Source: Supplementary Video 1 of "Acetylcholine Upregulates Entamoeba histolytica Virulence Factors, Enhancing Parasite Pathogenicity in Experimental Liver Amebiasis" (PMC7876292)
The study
The authors expose cultured trophozoites of the parasitic amoeba E. histolytica (strain HM-1:IMSS) to the neurotransmitter acetylcholine (ACh) and test what it does to the cells, including their movement.

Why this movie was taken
It belongs to a gradient chemotaxis assay. ACh (0.01, 0.0001 or 0.000001 µM) was injected into 0.75% agarose gel, trophozoites were placed around the gel and incubated 15 min at 37°C, then filmed by phase-contrast video on an inverted microscope. No fluorescent marker is used. Comparison conditions are serum-free medium (SFM, random motility), serum, and cytochalasin D (CD, an actin polymerization inhibitor, negative control). The caption puts the ACh source at the bottom centre. The file apparently joins several conditions; their order, and which one the first frame shows, are unsure. The last frame is dark with no clear cells. The methods give 114 frames, 2 s apart, about 4 min per recording. No scale bar or clock is seen in the two frames checked.

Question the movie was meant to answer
How do trophozoites move in each condition, how far, and in what direction relative to the source?

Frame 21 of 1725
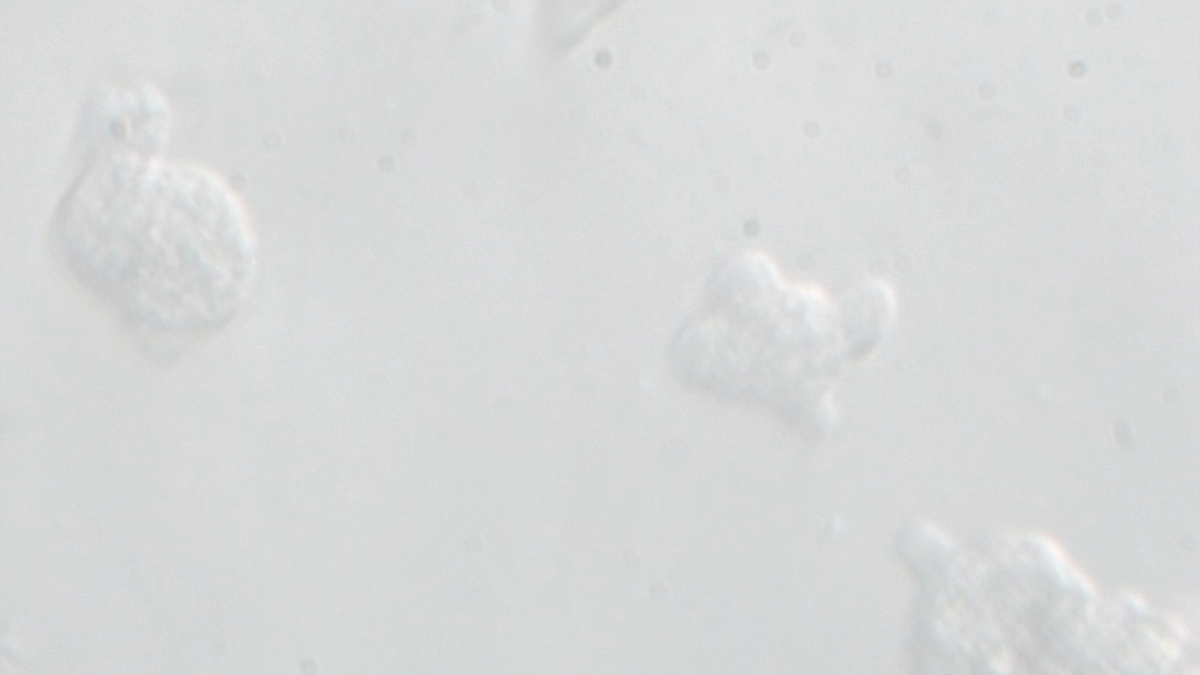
Entamoeba histolytica trophozoites crawl by coupling an actin cortex to a fluid, granule-filled endoplasm. In this species, other work shows that myosin II contraction raises internal pressure. Where the cortex weakens or detaches, the membrane balloons into a bleb, cytoplasm flows in, and actin rebuilds beneath it. A cell travels when one front dominates and its rear, the uroid, retracts. The assay asks whether ACh diffusing from the gel biases where fronts form; serum-free medium should reveal unguided movement, and cytochalasin D what remains when actin cannot polymerize.

Here the trophozoites are shaped unevenly, as amoebae with an active cortex would be. The central cell carries several smooth, rounded lobes pointing different ways, consistent with competing bleb-like pseudopods and no settled front. Its neighbour has a round, granular body, a narrow-necked knob on the side away from the stated source and a thin, clear margin on the side toward it. The knob could be a uroid and the margin a leading edge, or the knob could be a new pseudopod; one frame cannot decide. Granular cells, probably more than one in contact, lie at the field edge. The condition is unknown, and lobed shapes alone do not exclude cytochalasin D, so polarity and displacement must come from later frames.

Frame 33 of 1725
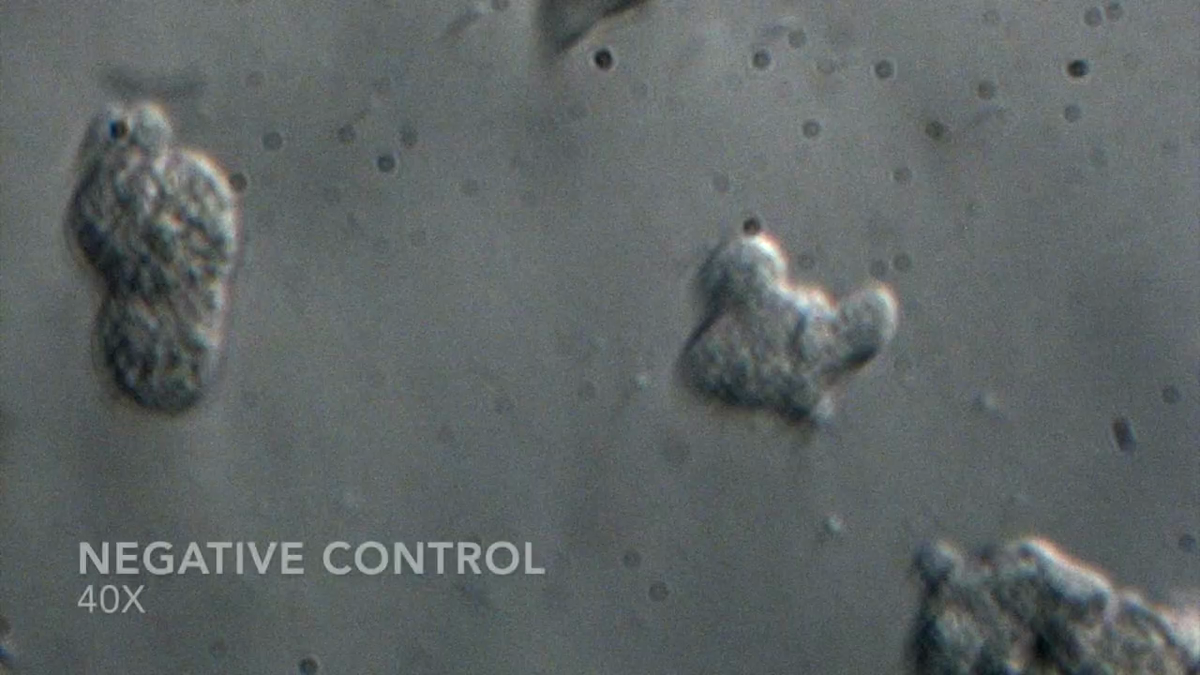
The left trophozoite has pushed its endoplasm into a broad lobe on the side facing the stated source, exactly where the thin clear margin stood. The lobe is already granular, with a waist behind it, and the main body has narrowed, so cytoplasm was moved forward. The opposite knob is slightly drawn in, which favours margin as front and knob as rear. The lobe appears in a single jump between held images, suggesting fast, pressure-driven blebbing, though its true duration is uncertain.

The condition is now labelled negative control, which the study defines as cytochalasin D. In other cells, bleb expansion needs pressure and a weak or detached cortex rather than new actin, so residual myosin contractility could drive this; incomplete inhibition is also possible. The central trophozoite rounds up one lobe and shortens its lower tip without moving away, so shape change has not become travel there. One lobe toward the source is not evidence of chemotaxis.

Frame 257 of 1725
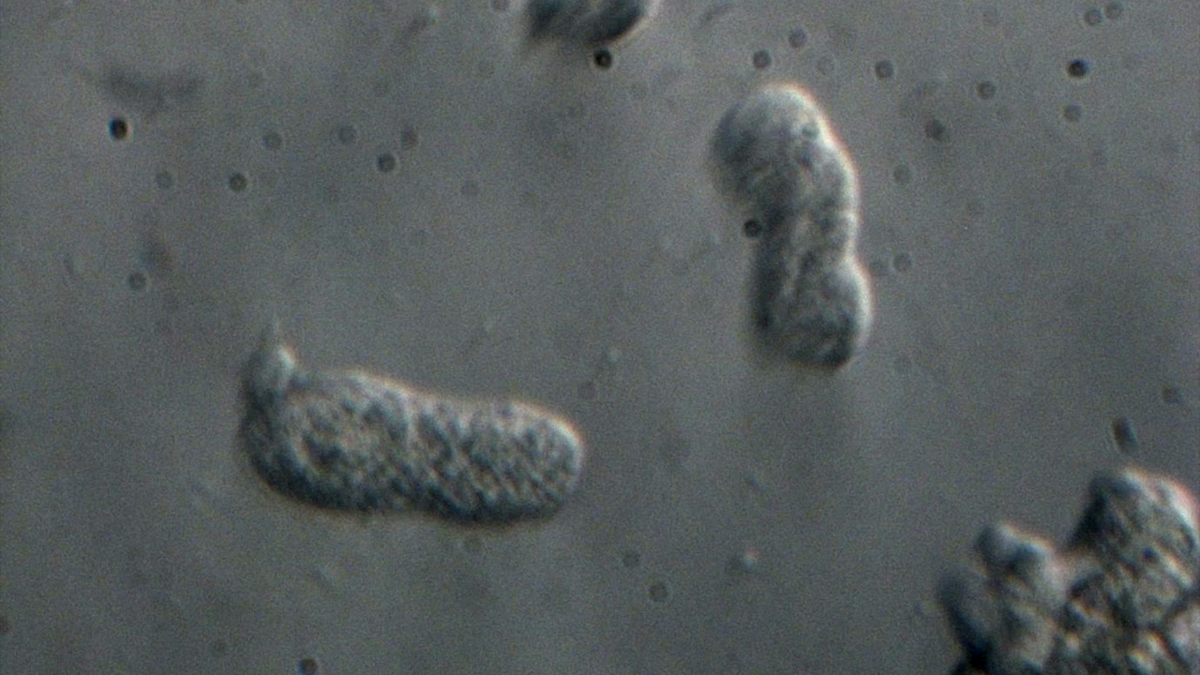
The left trophozoite completes a crawling cycle, confirming the earlier reading of margin as front and knob as rear. A small clear bleb on one side of its front is followed by a granular pseudopod in that direction, so the bleb probably redirected the cell. Endoplasm then fills the front while the rear thins to a stalk and shortens to a pointed uroid, as expected if rear contraction drives cytoplasm forward. The cell moves about one body length, first toward the source, then turning sideways.

The central trophozoite cycles through competing lobes until one dominates. It elongates and shifts modestly away from the source, with its former side lobe absorbed. Clustered cells change their lobes but mostly stay in place.

Two cells heading differently show no shared direction. Such coordinated travel argues against complete actin block: cytochalasin D inhibition may be partial, or this "negative control" may be an untreated one.

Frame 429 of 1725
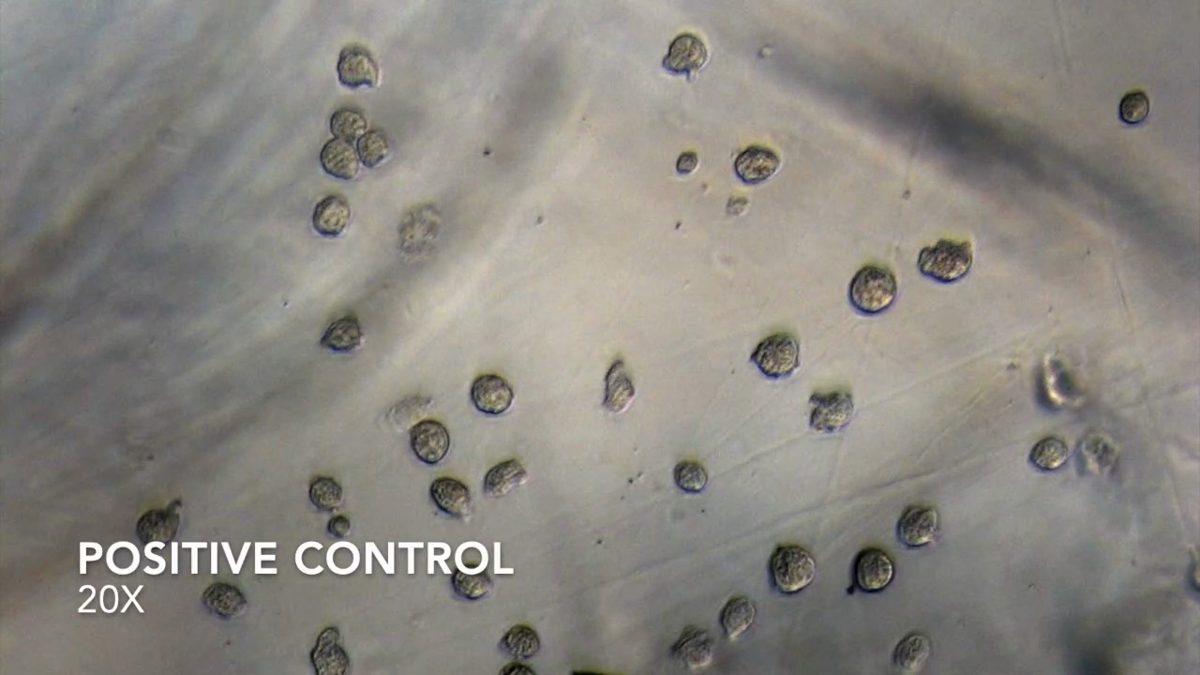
In the last negative-control frames, the left trophozoite keeps its polarity: endoplasm swells its front, the rear narrows behind the knobbed uroid, and the front bends back toward the stated source. The central cell widens at the end away from the source and tapers opposite. That persistence again argues against a fully blocked actin cortex.

The recording then switches to a "positive control", probably serum, with many more cells at 20X, so travel is best compared in cell diameters. These trophozoites are mostly rounded, but many are active. A touching pair separates, one cell to each side, with short angular protrusions. Another shifts about one diameter sideways, then draws out a pointed end. A cell in the upper cluster elongates and leaves it, heading away from the stated source, while others barely move. Pseudopods are therefore producing local travel without a shared heading so far. Rounding may reflect weak adhesion or pauses between fronts.

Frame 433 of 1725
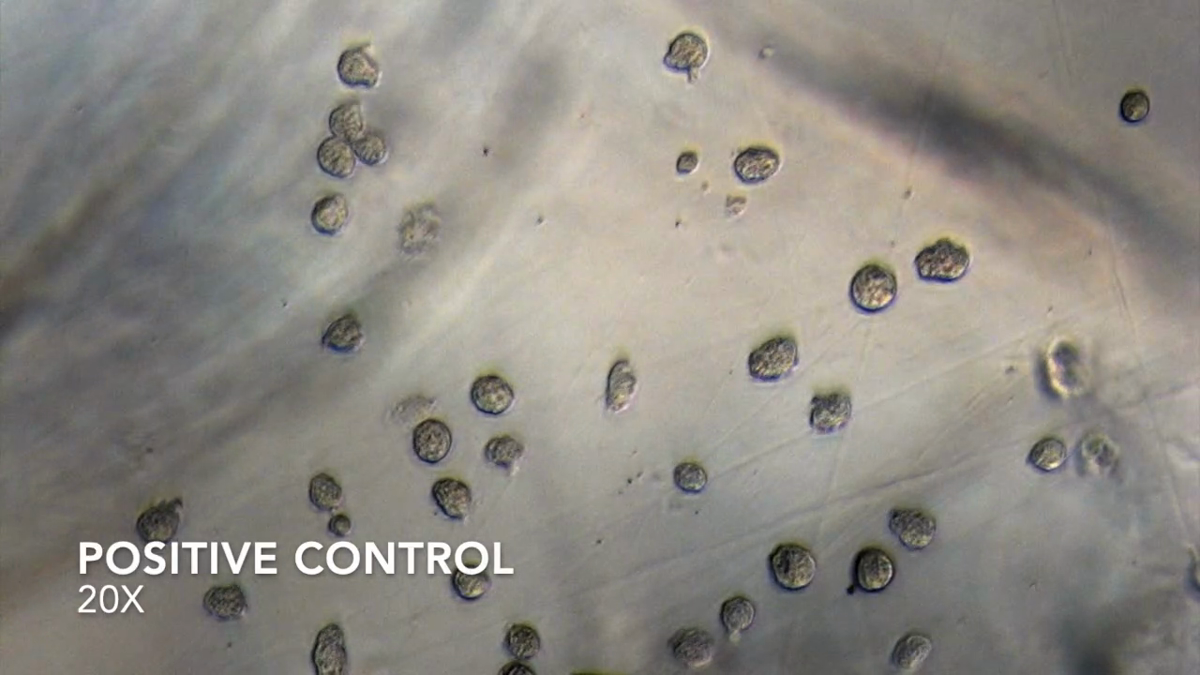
Several trophozoites turn over their fronts in this short interval, reshaping faster than they travel. The cell that carried short angular points becomes a smooth oval, its granular endoplasm now filling the side where one point stood. Its neighbour away from the source absorbs a side knob into a broader, lobed body, and a cell near the source side loses its waist as its narrow lobe widens. Cytoplasm probably flows into existing protrusions, driven by cortical contraction, though some points could simply have retracted.

One central trophozoite does travel: its rounded body shifts roughly half a diameter or more away from the stated source, leaving a short tail on the source side. That tail is probably a uroid or a remaining adhesion. Two other cells have similar source-facing tails but barely move, so tails alone do not establish heading. The round cells stay smooth and stationary beside active ones, showing that activity differs between cells. No shared direction is established.

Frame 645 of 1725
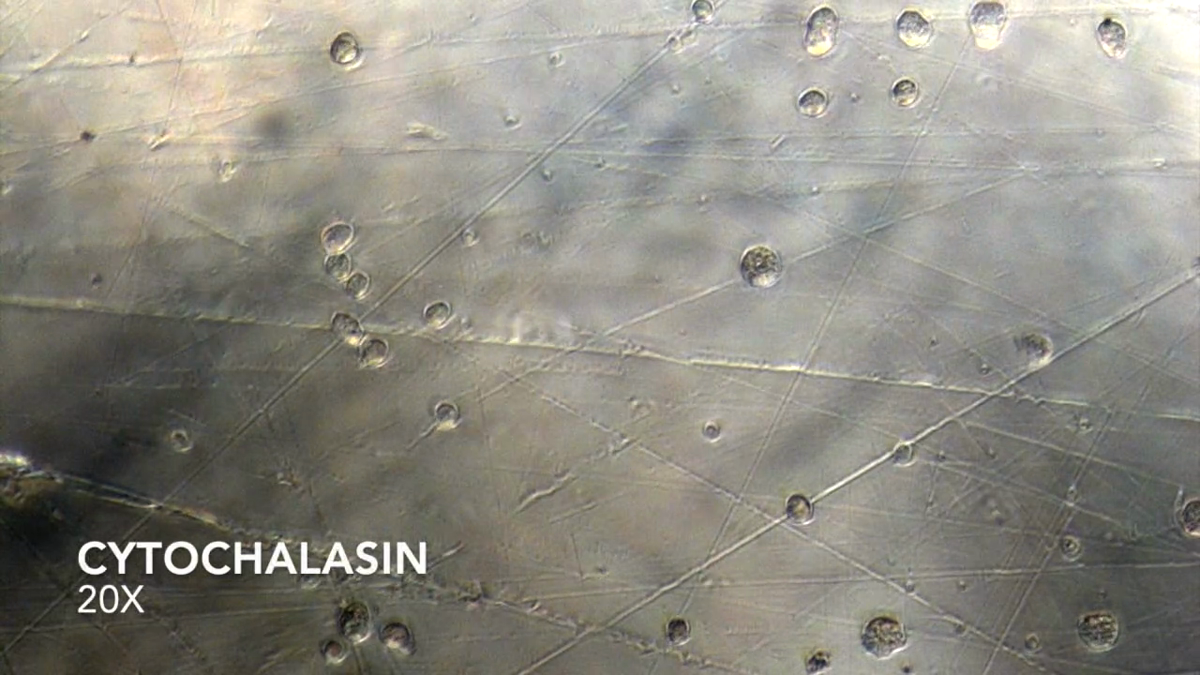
The positive-control trophozoites keep renewing their fronts, moving about a diameter or more and partly guiding one another by contact. A lobed cell travels sideways for more than two diameters, touches its round neighbour and apparently slides round it before the two part, so the once still round cell also shifts. A nearby pair meets and stays in contact while its partners change places. Two upper cells and several nearer the stated source move away from it: of about nineteen cells that can be followed, ten end a third of a diameter or more farther away and four nearer, while others only reshape. Small round bodies stay fixed among them, so simple flow is not enough. This is active motility with, if anything, a slight net shift away from the source.

The recording then changes to cytochalasin. These trophozoites are mostly round with smooth outlines and few obvious pseudopods, as expected if blocked actin polymerization stops a front from being consolidated. Several cells glimpsed during the changeover have barely moved, but that interval is too short to prove arrest, and rounding could also reflect weak attachment.

The separate label corrects my earlier identification: the "negative control" was probably serum-free medium, so its crawling need not mean incomplete actin inhibition.

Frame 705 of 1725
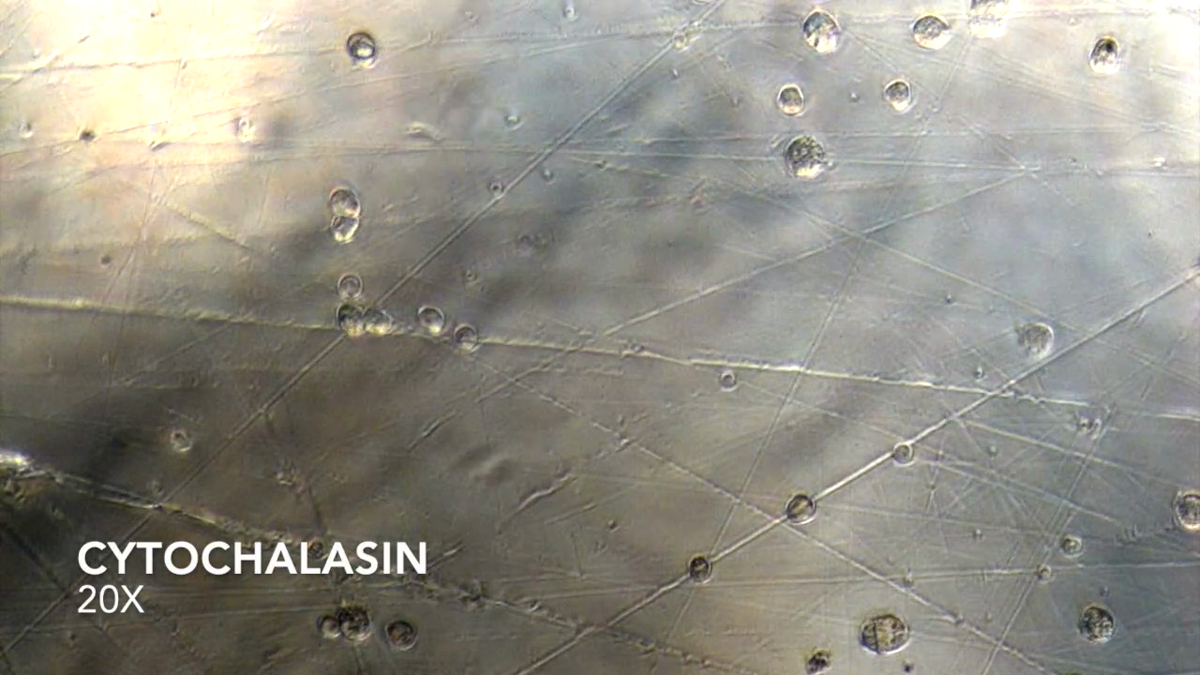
Under cytochalasin, most trophozoites stay rounded, and the displacement seen now looks passive rather than crawled. The large granular cell above the centre moves steadily about three diameters away from the stated source without forming a clear front or uroid. Smaller round cells elsewhere, and even tiny particles, shift in much the same direction, while others stay in place against the fixed scratches. Weak fluid flow carrying poorly attached cells explains this better than a common chemotactic response. In other work, E. histolytica forms actin-rich adhesion plates and contact dots that are lost when actin dynamics are blocked with other drugs (PMC5986921), so cytochalasin probably loosens the cells' grip; the stationary ones may still be anchored.

In the cluster on the left, a touching pair tilts and shifts the same way while remaining joined, leaving a third cell behind. Flow or residual cortical contraction could turn it. Blocking actin thus seems to remove effective crawling, but displacement alone would overestimate motility here.

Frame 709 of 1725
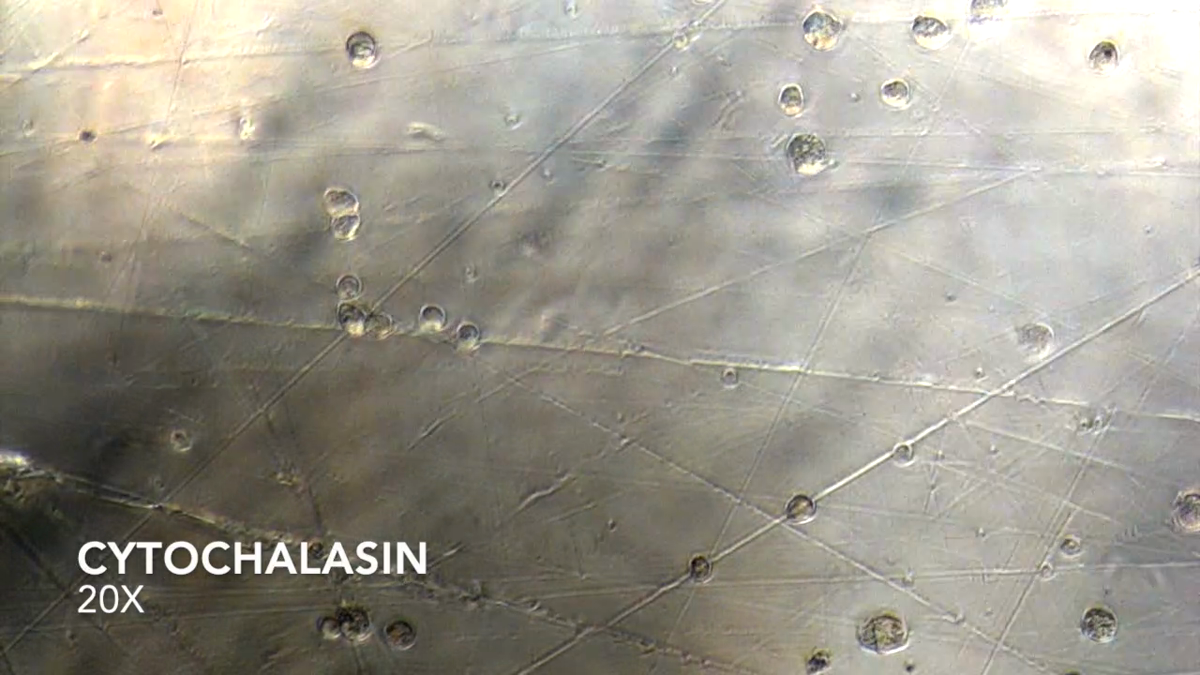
The cytochalasin-treated trophozoites still fail to build a front, and over this short interval they do little more than drift and change shape slightly. The large granular cell, a smaller round neighbour and a small cell near the middle of the field each shift by only a fraction of a diameter, mostly away from the stated source. None shows a pseudopod or uroid, which fits the earlier reading of loosely held cells carried by weak flow.

The joined pair on the left makes the clearest change. Its partner farther from the source broadens and leans sideways while the other stays in place, so the two pivot at their contact without separating. Residual myosin tension or passive rolling could explain this. Elsewhere, one small round cell looks more oval and the granules of a large cell appear rearranged, perhaps because these cells rotated. Such changes without travel suggest that the cells remain deformable but cannot turn deformation into crawling.

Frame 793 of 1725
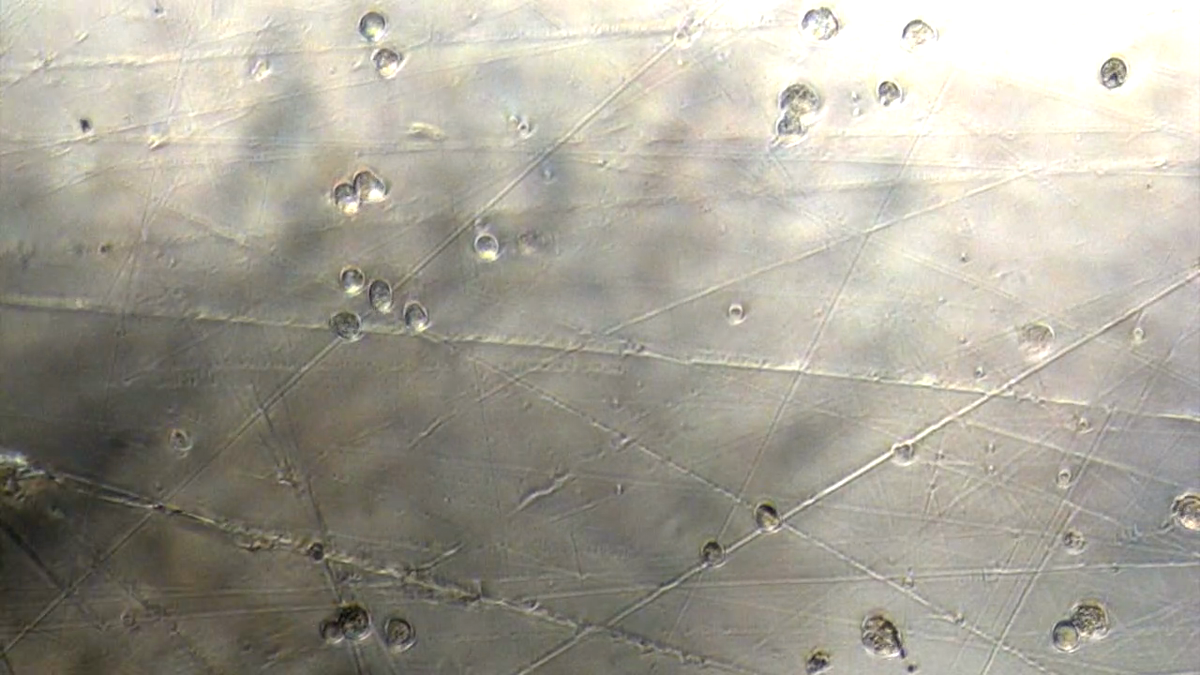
Cytochalasin-treated trophozoites still show no sustained front, but their displacements now diverge, so the single weak flow I invoked earlier cannot explain all of them. The large granular cell drifts away from the stated source, meets a smaller neighbour and then nearly stops. The neighbour, still in contact, swings round from its far side to its source-facing side. Sticky membranes rolling over one another could do this, although weak residual crawling is possible.

Steady drift still fits the small cell mid-field and one leaving the left cluster, each moving about three diameters away from the source. Meanwhile, one cell shifts sideways by about a diameter, another moves slightly toward the source, and several remain fixed. Some clustered cells become oval, and the joined pair turns from upright to sideways, so the cells still deform, perhaps through residual myosin tension. Near the upper left, two cells appear where one was seen, more likely an overlap resolving than a division. Movement without polarity or a common heading does not indicate chemotaxis.

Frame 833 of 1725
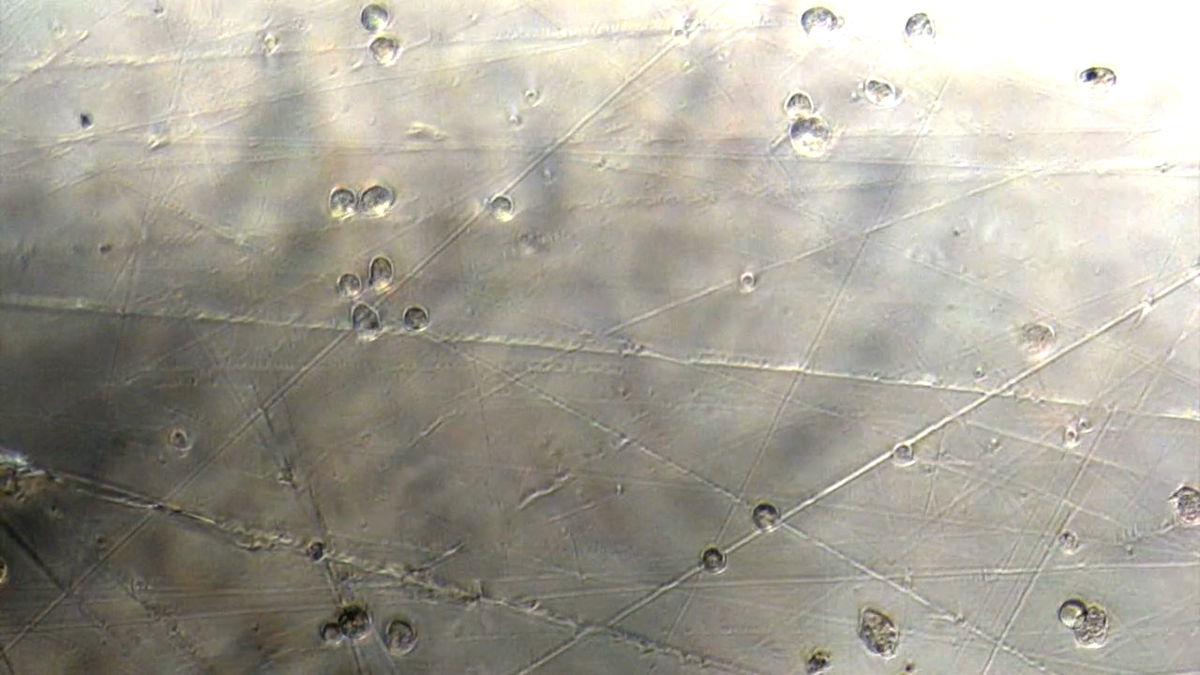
Cytochalasin-treated trophozoites show two kinds of movement here: passive drift and local deformation around contacts. A small mid-field cell, the lone cell beside the left clusters and several much smaller bodies all shift steadily away from the stated source, leaning the same way, while other cells stay fixed. Bodies so different in size moving alike strengthens the case for weak flow, with anchored cells resisting it.

The large granular cell behaves differently. Still touching its neighbour, it moves toward the source, against the drift, as the neighbour swings round to the far side. Nearer the source, a granular cell and a smooth pale sphere, perhaps a rounded cell, pivot likewise. Adhesion between cells, plus residual myosin tension or rolling, could turn them; incomplete actin inhibition remains possible.

The left joined pair parts briefly as its right partner draws out into a long, bent shape, then the two come back together. Just below, a cell touches its neighbour, then stretches into an upright oval, and on the far right another flattens. Contact is therefore not permanent even though no cell sustains a front and uroid, so contractility may persist without effective crawling.

